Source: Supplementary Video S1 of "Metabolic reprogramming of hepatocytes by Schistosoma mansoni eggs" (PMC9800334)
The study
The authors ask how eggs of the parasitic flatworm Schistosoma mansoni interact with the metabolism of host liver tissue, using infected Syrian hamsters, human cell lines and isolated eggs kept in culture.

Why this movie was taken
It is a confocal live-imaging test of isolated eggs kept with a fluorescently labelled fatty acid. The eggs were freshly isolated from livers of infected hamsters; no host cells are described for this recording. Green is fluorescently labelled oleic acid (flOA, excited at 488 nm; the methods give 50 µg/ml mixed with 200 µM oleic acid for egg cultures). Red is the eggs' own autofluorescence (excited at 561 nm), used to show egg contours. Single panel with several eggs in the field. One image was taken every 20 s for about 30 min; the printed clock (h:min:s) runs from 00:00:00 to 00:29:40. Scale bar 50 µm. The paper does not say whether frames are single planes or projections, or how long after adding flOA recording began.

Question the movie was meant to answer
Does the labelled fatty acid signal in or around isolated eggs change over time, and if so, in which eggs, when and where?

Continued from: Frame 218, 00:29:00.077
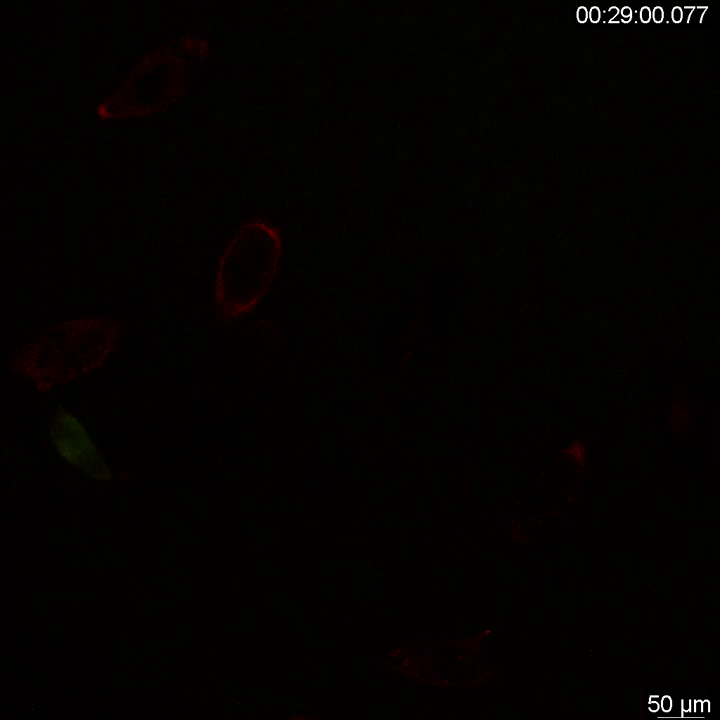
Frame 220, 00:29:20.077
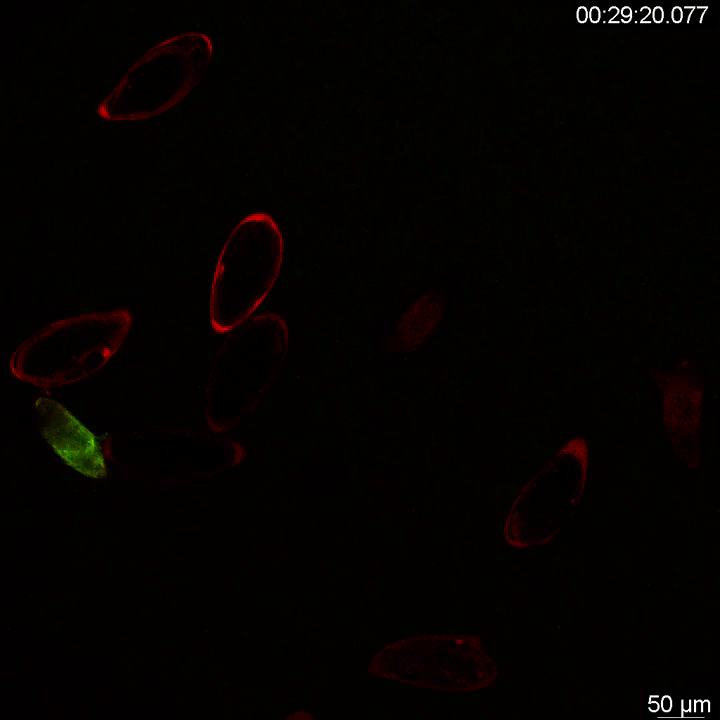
The labelled egg has kept its flOA through the disturbance, and no other egg has gained any. Shell outlines across the field sharpen together as focus recovers, so the sudden brightening is not a burst of uptake. The label is again granular and strongest toward the originally labelled end, fading toward a faint far tip, and the small tuft beside the neighbouring egg is still attached. The even profile 20 s ago now looks like a different optical section rather than further spread.

This section helps to place the label. Neighbouring eggs are cut through so that their shell autofluorescence forms thin rims around dark interiors, yet the labelled egg has a brighter rim and an interior filled to at least half the rim's brightness. A coat on the shell alone should have left a dark centre, so some label probably lies in the tissue within, with more at or near the surface. A shallower cut through this particular egg is still possible.

The uppermost egg's bright narrow tip and a spot on the brightest shell's inner wall reappear, as in the first seconds, while the isolated egg's spine leaves view; the section has probably returned near its starting depth. In the egg above the labelled one, a rounded dark space borders a bright spot on the inner wall, but after refocusing it cannot count as movement.

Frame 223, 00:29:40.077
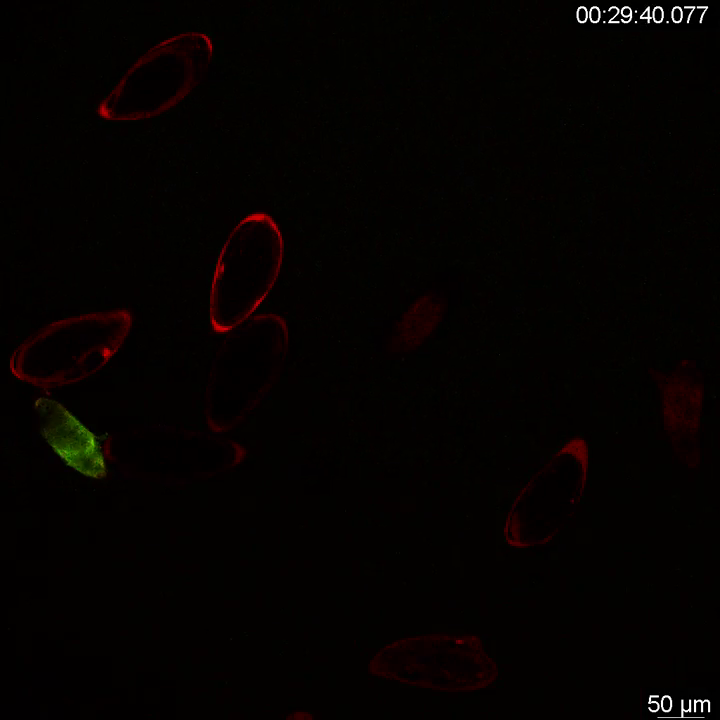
The labelled egg ends the recording still holding its flOA, with no measurable gain or further spread in these last 20 s: the label is strongest toward the original end, granular along the body and faint at the far tip. No other egg has acquired detectable label. Over half an hour, then, one egg loaded slowly from one end while its neighbours in the same medium did not, which points to a difference in shell permeability, damage or physiological state. Its interior is still filled while neighbouring shells in focus surround dark interiors, so part of the label probably lies in larval tissue or its envelopes, with more at or near the surface; a single section cannot prove it.

In the uppermost egg, the inner contour sharpens into a smoother oval and the space at the end away from the bright tip looks slightly clearer, while its shell stays still. The change is small and comes just after refocusing, and the lowest egg's interior also fades slightly, so residual focus recovery explains it at least as well as a shift of the larva. The rounded space in the egg above the labelled one persists.

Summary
Schistosome eggs enclose an embryo or larva in a rigid, porous shell. Because schistosomes cannot make fatty acids [PMC3486914], the larva needs yolk or host lipid. At 00:00 only one of about ten well-visible eggs carried weak flOA signal, capping one end. Several eggs shifted passively in the first minutes, and the patch turned with its egg. The signal then rose almost steadily, roughly doubling from 00:20 to 04:00 and reaching about eleven times its 00:20 value by 28:20, without clear saturation. Label advanced from the first end along the body, most visibly from about 07:00. No neighbour gained detectable interior label, although specks stuck to one shell.

All signals vanished together at 28:40 and returned from 29:00, an imaging disturbance rather than label loss. At 29:20 the other eggs' profiles resemble those of the first seconds, so the section probably returned near its starting depth. There the labelled egg gives about ten times the signal it gave at 00:20, along nearly its whole length. This supports real accumulation rather than focus drift.

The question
Yes, in one egg. The labelled fatty acid rose gradually from the first minutes to 28:20, spreading from one end over most of the body, and was still present at 29:40. The other eggs showed no detectable interior label throughout; the only nearby signal was small shell-bound specks, faint from about 01:20, and a tuft beside the labelled egg.

The movie answers partly. At 29:20 the labelled egg is filled inside a brighter rim while neighbouring shells surround dark interiors, so some label is probably inside; the companion 3D movie also shows granular signal within one spined egg's outline. It does not show whether this egg is alive, damaged or unusually permeable. One egg cannot establish how common uptake is, and the time since flOA was added is unknown.

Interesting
Label loads from one end. A local shell defect, permeable region or lipid-rich tissue could cause this. I am fairly sure of the polarity and unsure of the cause. In other work, granular contents [PMC3078923] and entry of some dyes [PMC6524036] mark dead eggs, so this egg may be dead or damaged. Z-stacks with a membrane-impermeant dye, plus a wash with fatty-acid-free albumin, would separate entry from adsorption and damage.

The uppermost, unlabelled egg probably holds a living larva: from 13:40 to 16:20 the contents of its narrow end open, shift and close three times, about once a minute, inside a still shell. Confidence is moderate to high for movement, low for the true rhythm at one image per 20 s. The isolated egg's inner mass also changes from finger-like to wedge-like (17:00 to 19:00), with lower confidence because focus drifted. A live larva may thus exclude visible label. Faster focus-locked imaging, then viability staining or hatching of the same eggs, would test this.

Specks stay on the neighbouring shell without spreading inward. The shell may bind lipid aggregates that the larva cannot readily use. Persistence is clear, composition is a guess. Comparing albumin-bound flOA, free dye and emptied shells would test it.

